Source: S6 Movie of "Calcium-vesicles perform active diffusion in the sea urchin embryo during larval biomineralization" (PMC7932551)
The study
The authors film live Lytechinus variegatus embryos at the gastrula stage in 3D, and compare cells and vesicles in skeleton-forming (skeletogenic) cells and in ectodermal cells, the outer layer, with and without inhibition of the VEGF receptor (VEGFR), which is expressed only in the skeletogenic cells.

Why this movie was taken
It is one of three example movies of embryos treated with the VEGFR inhibitor axitinib (150 nM); others show DMSO controls. Green is calcein, taken up from the sea water and washed out 2-3 h before the experiment, marking calcium vesicles; white is FM4-64, marking cell membranes. The embryo is held in low-melting agarose. Single panel: a 3D volume projected from a fixed viewpoint. The caption places a cluster of skeletogenic cells at the bottom left. The counter at upper left (1 to 200) appears to be the frame number, not time; intervals in the example movies were 3.26-6.12 s, and the exact value here is not given. No scale bar is visible in the frames shown.

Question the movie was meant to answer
How do the cells and the calcium vesicles look and behave over time when VEGFR is inhibited?

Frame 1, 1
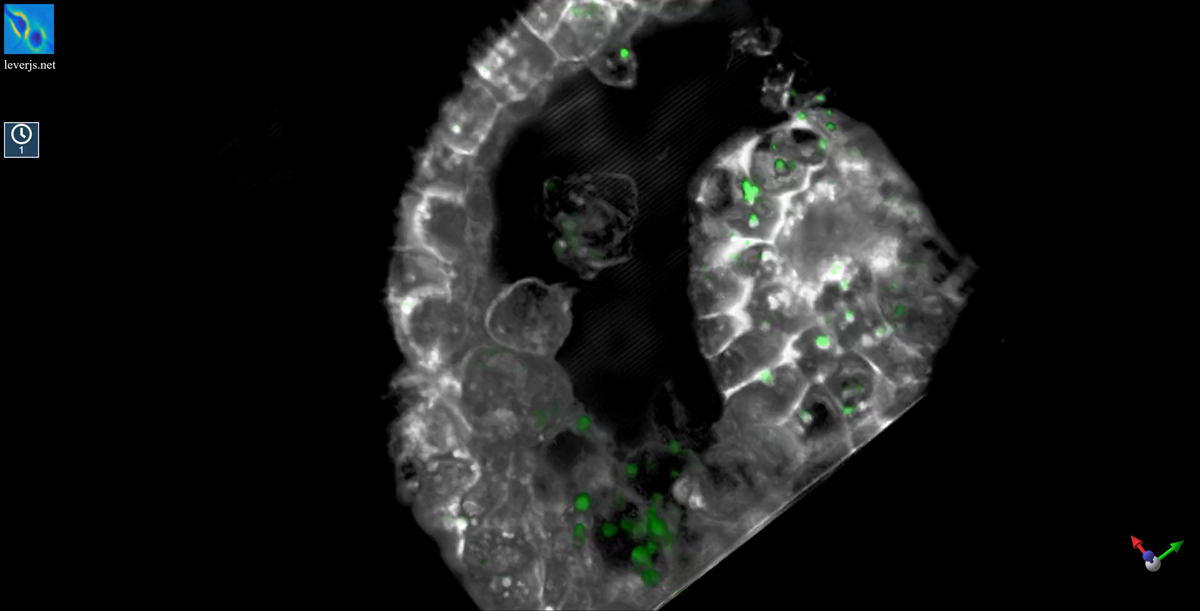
This gastrula has an outer ectodermal epithelium around the fluid-filled blastocoel. The thick-walled mass across the cavity, its cells outlined by FM4-64, is probably the archenteron, the embryonic gut. Skeletogenic cells are mesenchyme that left the epithelium earlier. In untreated embryos they follow ectodermal VEGF, fuse through their filopodia into a syncytium, and build calcite spicules in a shared, membrane-bound compartment (PMC12315553). They take up calcium from sea water, partly by endocytosis (PMC5986267), and concentrate it in vesicles thought to supply mineral to the spicule. Axitinib blocks VEGFR, so the experiment asks which cell and vesicle behaviours persist without that signal.

Calcium uptake has clearly not been abolished, although no elongated calcein-labelled spicule is visible. The caption puts the skeletogenic cluster in the lower left, which contains two kinds of tissue. Pale, rounded cells with little calcein lie against the ectoderm's inner face, like the pale clustered cells of the other inhibited embryos. Beside them, at the base of the blastocoel, large round calcein vesicles crowd a membrane-poor space; these probably sit in one or a few large cells, and whether those are typical skeletogenic cells is uncertain. Presumed gut cells also hold many vesicles, the ectoderm few. One rounded cell bulges from the pale group into the cavity and another appears isolated; membrane dye cannot identify their lineage. Because calcein was washed out 2–3 h earlier, these vesicles report earlier uptake; one frame cannot show whether they move.

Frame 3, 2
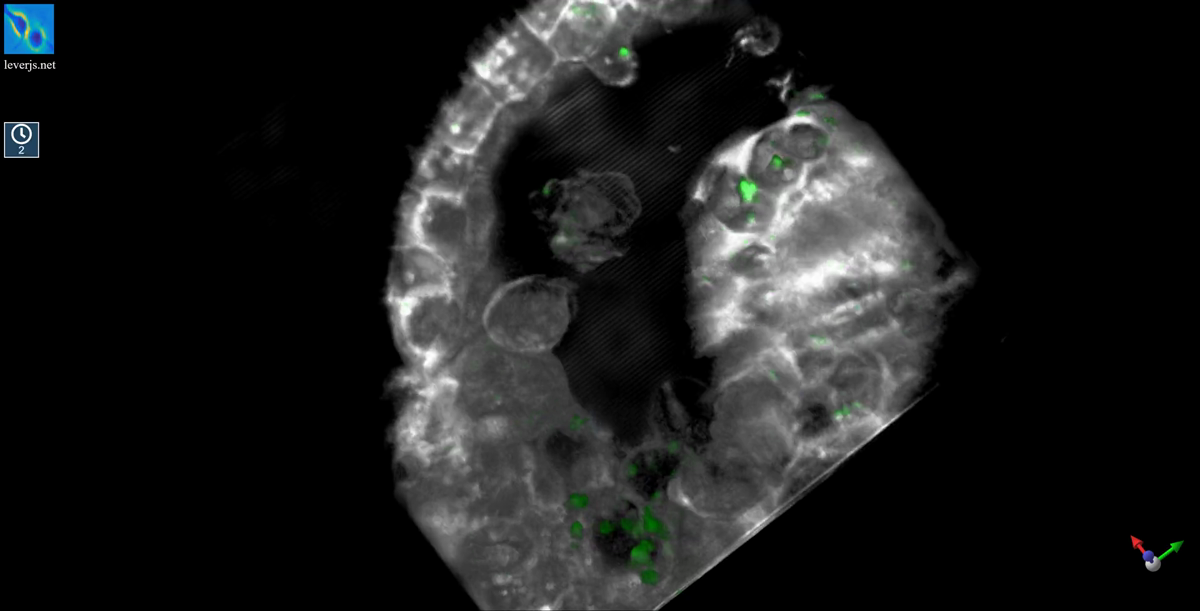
The skeletogenic cluster keeps its calcium stores over this single step: most calcein vesicles at the base of the blastocoel reappear in nearly the same arrangement, with only small shifts. At one volume per few seconds, as in the example movies, this suggests the vesicles are confined within cells, though one step cannot separate local jiggling from transport.

In the presumed gut, many vesicles and cell borders disappear together, while the bright vesicle group near its upper end persists. Simultaneous release of calcium by so many cells is unlikely; the streaked membranes suggest the tissue moved during the volume scan, or now lies at another depth, perhaps because beating cilia rock the embryo. The upper ectoderm stays almost fixed, so any movement was not a simple sideways shift. The isolated blastocoel cell and the small one near the gut tip changed outline; protrusive activity is possible, but the same displacement could explain it.

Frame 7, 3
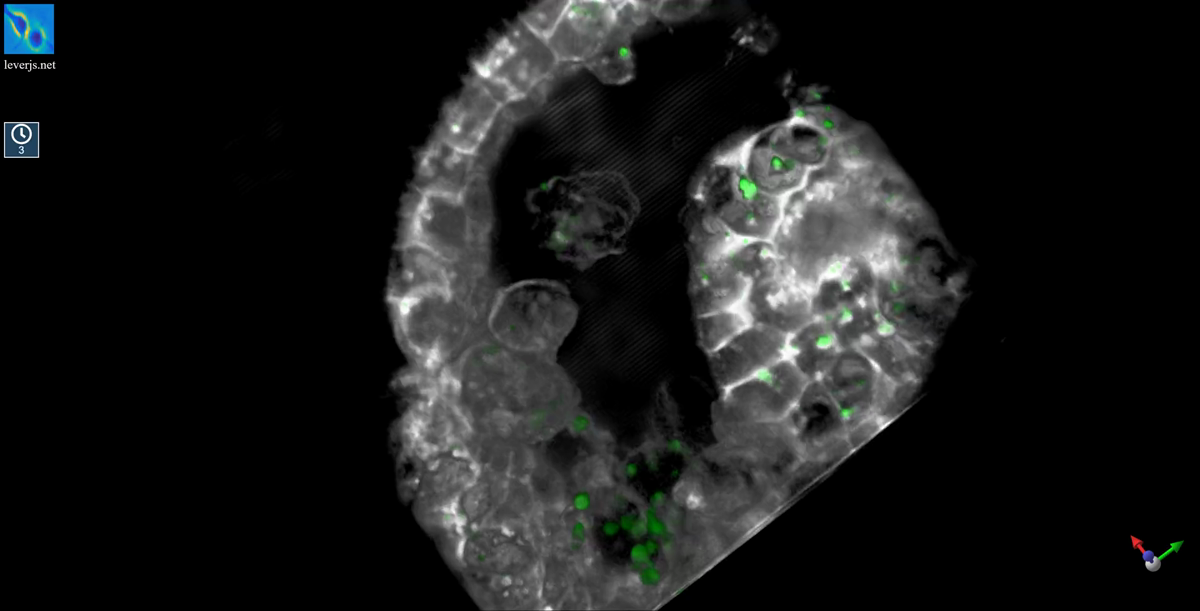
The presumed gut had not lost its calcium stores: within one step its calcein vesicles are visible again, scattered through the lower half, and the FM4-64-lined borders of the closely packed cells facing the blastocoel are sharp. Discharging and refilling so many vesicles in seconds is implausible, especially with calcein washed out, so the previous loss was very probably brief tissue movement during the scan. Some of these vesicles lie against membrane-dye-rich spots, which would fit endocytic compartments, though projected depth could create the overlap.

At the base of the blastocoel, the large calcein vesicles again look like separate round bodies in nearly the same arrangement. This supports confinement in cells and shows no directed traffic or fusion yet under VEGFR inhibition.

The isolated blastocoel cell remains irregular, with a thin membrane loop standing off its ectoderm-facing side a little further than before. The loop may be a bleb or ruffle expanding, but because the whole embryo apparently moved, this step cannot establish active protrusion.

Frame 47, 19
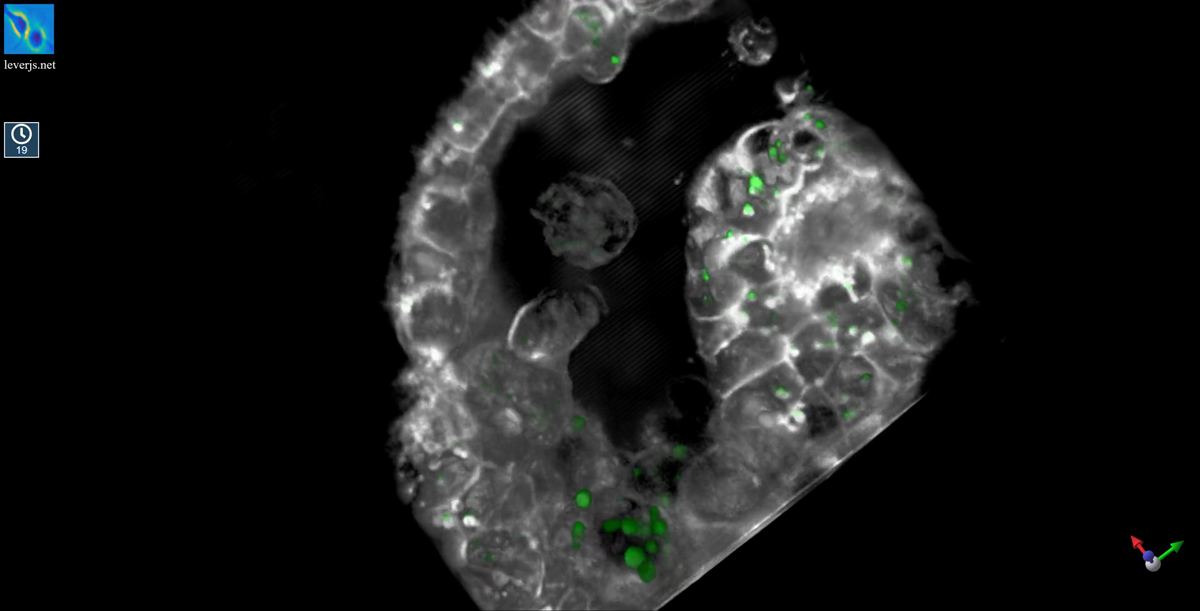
The rounded cell bulging into the blastocoel from the pale group is actively changing shape: it stays nearly spherical until about clock 11, then lengthens into a lobe pointing into the cavity. Neighbouring ectoderm barely moves, so rocking alone explains this poorly. Cortical actomyosin pressure probably drives the lobe, as in blebbing cells, although actin is not labelled. At the base of the blastocoel beside the gut, a thin-walled, vesicle-free bulge also appears and persists, perhaps another bleb or a cell entering view. Neither cell can be identified as skeletogenic by membrane dye alone.

In the presumed gut, the bright calcein group near the tip loosens from about clock 9, and the vesicle that lay below it at clock 1 is clear again. This could be local rearrangement within a cell or a return to the imaged depth. The isolated cell pushes out small vesicle-bearing knobs around clock 5, then becomes smoother as its calcein largely leaves view; rotation or depth change is likelier than release.

The large calcein vesicles beside the pale group mostly keep their places, with still no spicule: stores persist under VEGFR inhibition without obvious directed transport.

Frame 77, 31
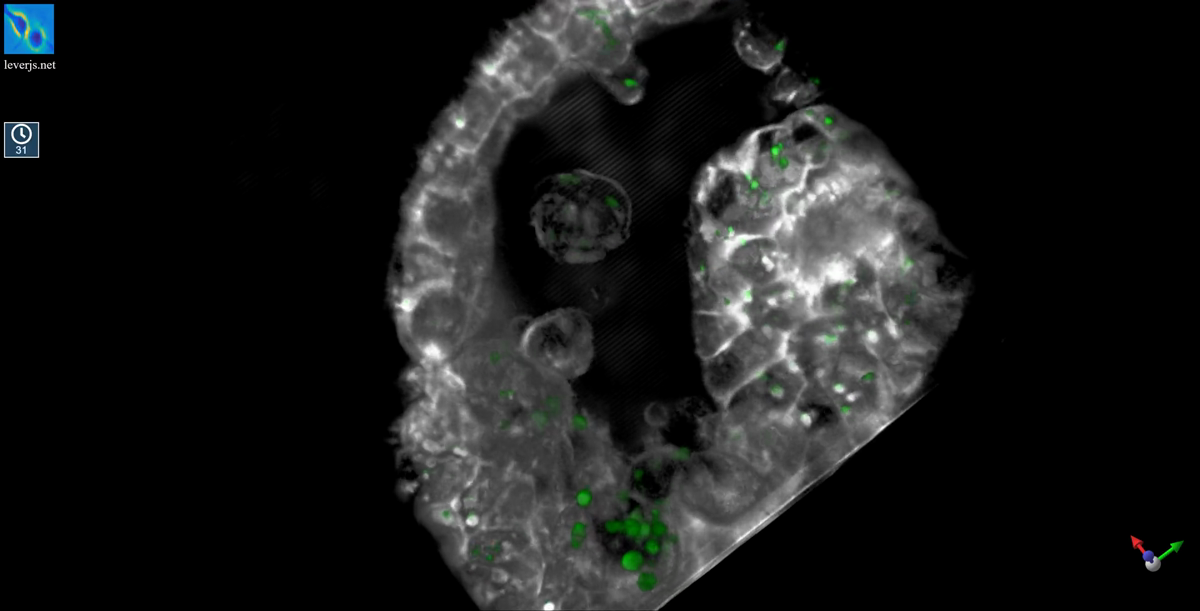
The cells facing the blastocoel extend and withdraw lobes, supporting the blebbing idea from the last note. The lobed cell on the ectoderm's inner face draws its protrusion back gradually and is nearly round again, while higher up a smooth ectodermal bulge pushes out a narrow lobe from about clock 27, with a calcein vesicle now lying within it. Pressure-driven expansion followed by actomyosin-driven retraction would probably explain this cycle. The thin-walled bulge beside the gut is gone, leaving a smaller ring nearby, as a retracted bleb might.

The isolated cell alternates between angular and rounded outlines, and its calcein vesicles reappear, supporting the view that they had turned out of view.

In the presumed gut, the bright calcein group near the tip breaks up and fades by about clock 27, with vesicles visible there again by clock 31; local redistribution or depth change is likelier than discharge.

In the skeletogenic cluster, two large vesicles that touched drift slightly apart, but the group stays confined and no spicule is visible.

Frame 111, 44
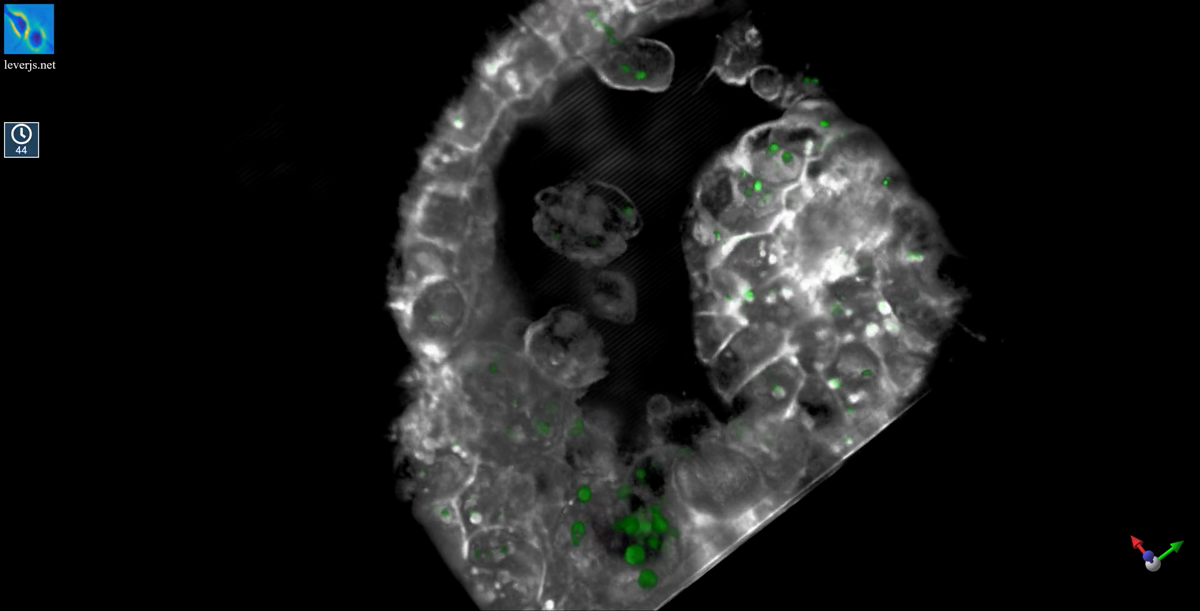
The cell on the upper ectoderm is inflating its protrusion: the narrow lobe persists to about clock 35, rounds up, and by clock 40 is a broad, smooth, membrane-rimmed bulge. Calcein vesicles lie inside by clock 42–44, so cytoplasm and calcium stores probably flow in with it, as expected for a pressure-driven bleb. At 3–6 s per count, this took about a minute or less, plausible for large blebs in other cells.

Other blastocoel cells stay active too. The isolated cell turns from round to irregular, with a thin membrane arc standing off its interior, and the lower rounded cell extends again. Between them a ring-like profile appears from about clock 37 and strengthens, either a bleb or a cell entering view. Near the gut tip, a small ring and a fine, possibly filopodial process appear.

In the presumed gut, paired calcein vesicles persist near the tip, favouring rearrangement over discharge. The skeletogenic cluster's large vesicles stay in place, so surface motility continues under VEGFR inhibition without obvious net vesicle transport.

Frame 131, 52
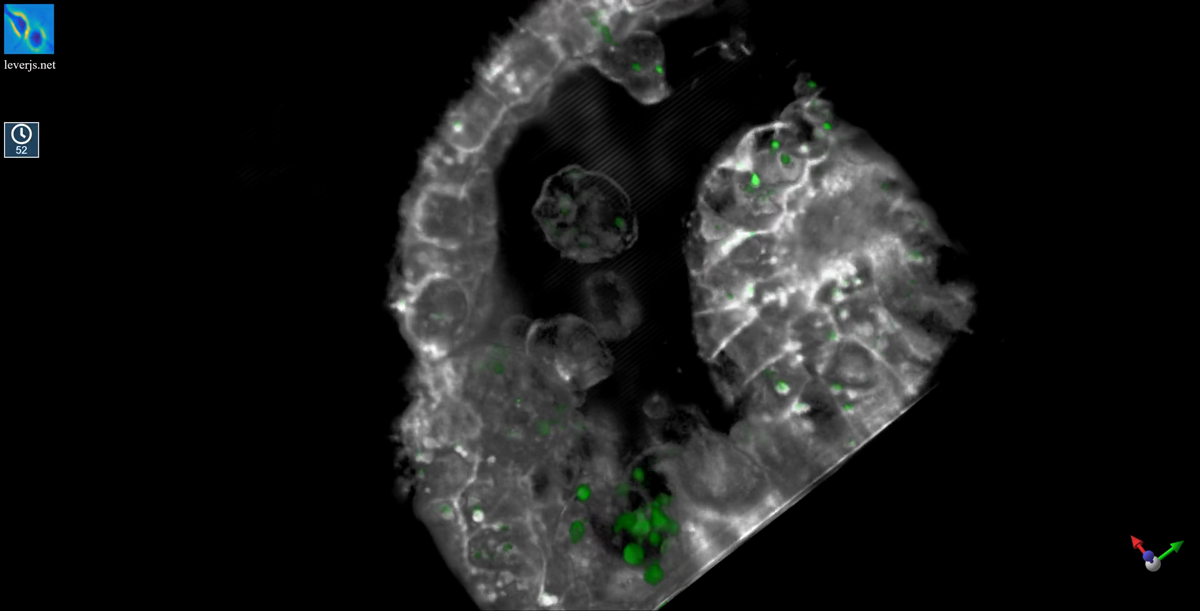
The upper ectodermal cell starts a new bleb on top of the old one. From about clock 47 a small, smooth bud emerges from the leading side of its broad bulge, and by clock 52 the whole protrusion tapers into the blastocoel. Its calcein vesicles stay mostly behind the new tip, so membrane and fluid probably advance first where the cortex is weak, with organelles following, as in the earlier cycle.

The isolated cell reverses its irregular phase: the standing-off membrane arc gives way to an almost complete round rim by clock 49–52, consistent with the cortex reassembling and contracting. Near the gut tip, the small ring shrinks and vanishes and the cell with the fine process fades to fragments; retraction or loss from view could explain either.

Inside the presumed gut, a calcein vesicle brightens beside membrane-dye-rich material from about clock 47, then appears as several small spots by clock 52. This could be endosomal sorting or vesicles shifting in depth. The skeletogenic cluster's large vesicles remain confined, with no spicule visible.

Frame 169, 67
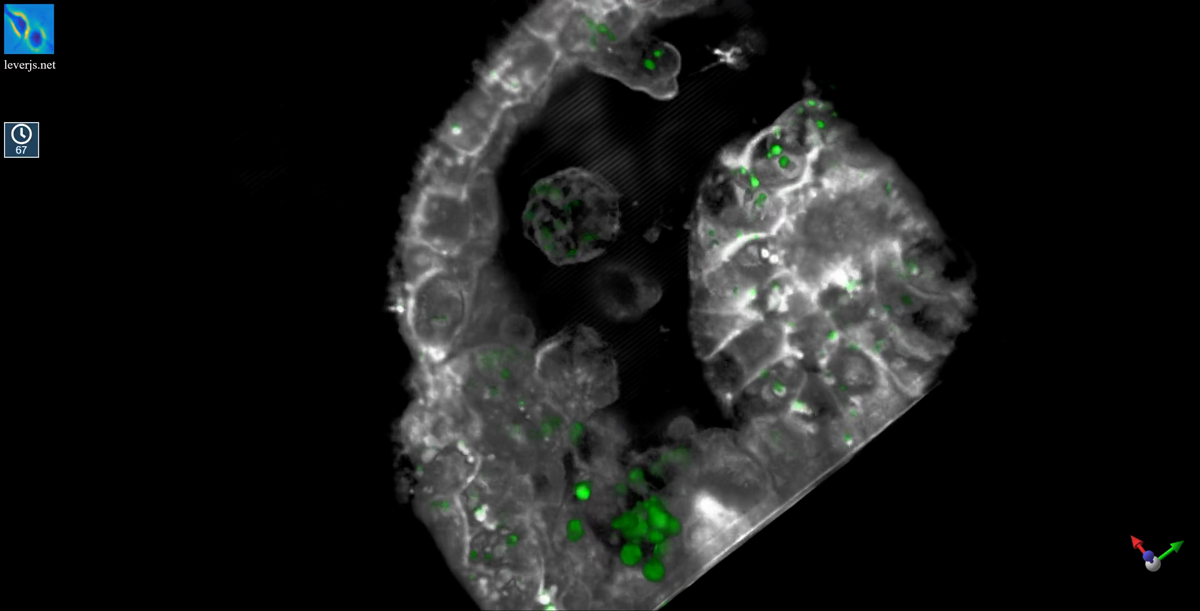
The weakly labelled, ring-like profile between the two rounded blastocoel cells now behaves like a cell: it rounds up, then by about clock 59 puts out a small bud on its gut-facing side that is still there at clock 67. Its dark centre may be the nucleus, which FM4-64 should not label. Local cortical weakening would explain the bud. Between the isolated cell and the gut, a long thin strand appears at clock 61–63 and breaks into fragments by 65, probably a filopodium crossing the imaged depth.

The upper ectodermal cell extends further, buds again at its tip by clock 62, and now carries two calcein vesicles well into its main lobe, fitting the earlier idea that organelles follow the membrane front. The cell near the gut tip had not been lost: it reappears rounded at clock 57 and is bright and spiky by clock 67, possibly with filopodia.

More calcein becomes visible in the lower left: the large-vesicle group fills out, its two lowest members come close again, and small vesicle groups appear inside the pale rounded cells beside it. With calcein washed out, new uptake cannot explain this. A strongly FM4-64-labelled cell border emerges next to the group at the same time, so drift through depth is the likeliest cause. No spicule is visible.

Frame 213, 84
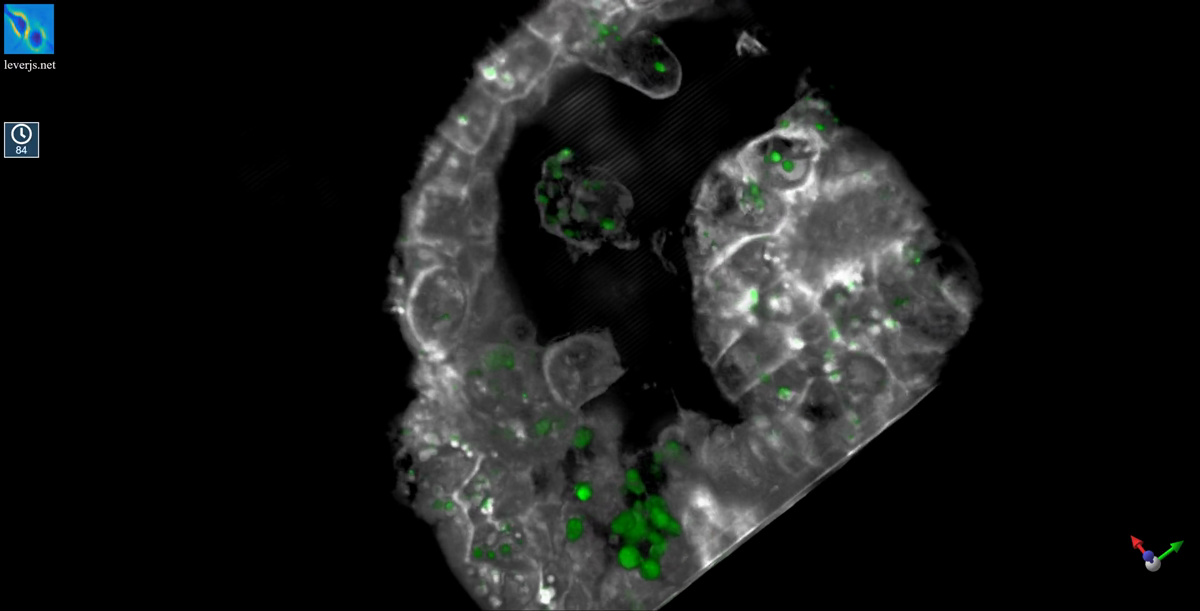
The upper ectodermal cell finishes a bleb cycle without withdrawing: the tip bud is absorbed, and by about clock 78 the protrusion is one broad, smooth lobe with a calcein vesicle still inside. The cortex has probably re-formed under the expanded membrane, stabilising the lobe.

The isolated cell shows both halves of a bleb cycle. A thin, vesicle-free membrane blister stands off its gut-facing side at clock 71–73 and is drawn in by about 81, as a refilled actomyosin cortex would do. At the same time its vesicle-rich, ectoderm-facing half pushes out an arm that already contains calcein vesicles by clock 81–84, so here organelles travel with the protrusion. A smooth grey body with no calcein inside the cell may be its nucleus.

The ring-like cell fades steadily and is gone by about clock 78, more likely leaving the imaged depth than retracting. The spiky cell near the gut tip holds out a thin, filopodium-like process toward the ectodermal lobe at clock 70–73, then shows only fragments.

In the presumed gut, the paired calcein vesicles persist inside an increasingly clear cell outline, supporting stable storage. The large vesicles at the base remain clustered with only small shifts, and no spicule is visible.

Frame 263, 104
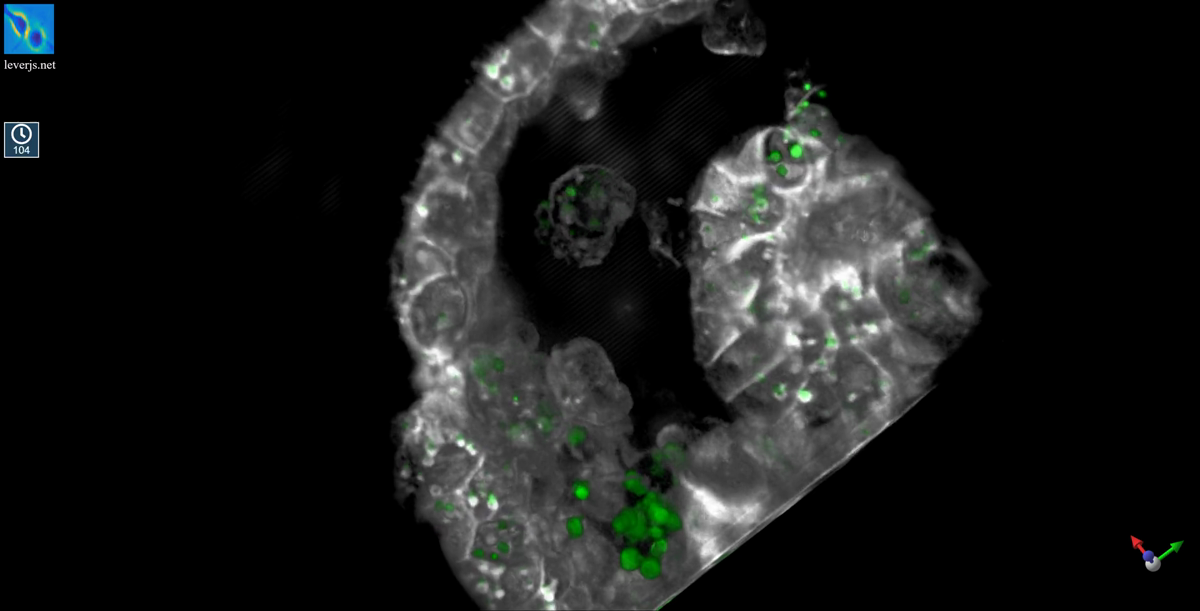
The upper ectodermal cell gives up its protrusion: the lobe shortens from about clock 87, still holding a calcein vesicle at clock 91, and by clock 97 only a faint stub remains. My idea that a re-formed cortex had stabilised this lobe now looks wrong; actomyosin retraction fits better, though part of it may have left the imaged depth. The lower rounded cell does the reverse, pushing a bud upward by clock 87 that lengthens and then broadens into a lobed front. The isolated cell draws its vesicle-bearing arm back, and is compact and nearly round again by about clock 105.

At the presumed gut tip, calcein vesicles advance from about clock 91 into a slender process reaching into the blastocoel, so organelles can enter thin protrusions as well as blebs. A third bright vesicle joins the pair below, probably by shifting in depth. Nearby, the fragmentary cell enlarges into a lobed body beside the ectoderm.

The large vesicles at the base keep their grouping without a spicule. One of them, faint at clock 84, becomes a clear compartment with a calcein-rich rim and paler centre by clock 94, as if calcium or dye were concentrated at its edge, or as if it had moved into view. In the pale cells beside them, two small vesicle groups persist, dimming and sharpening from step to step.

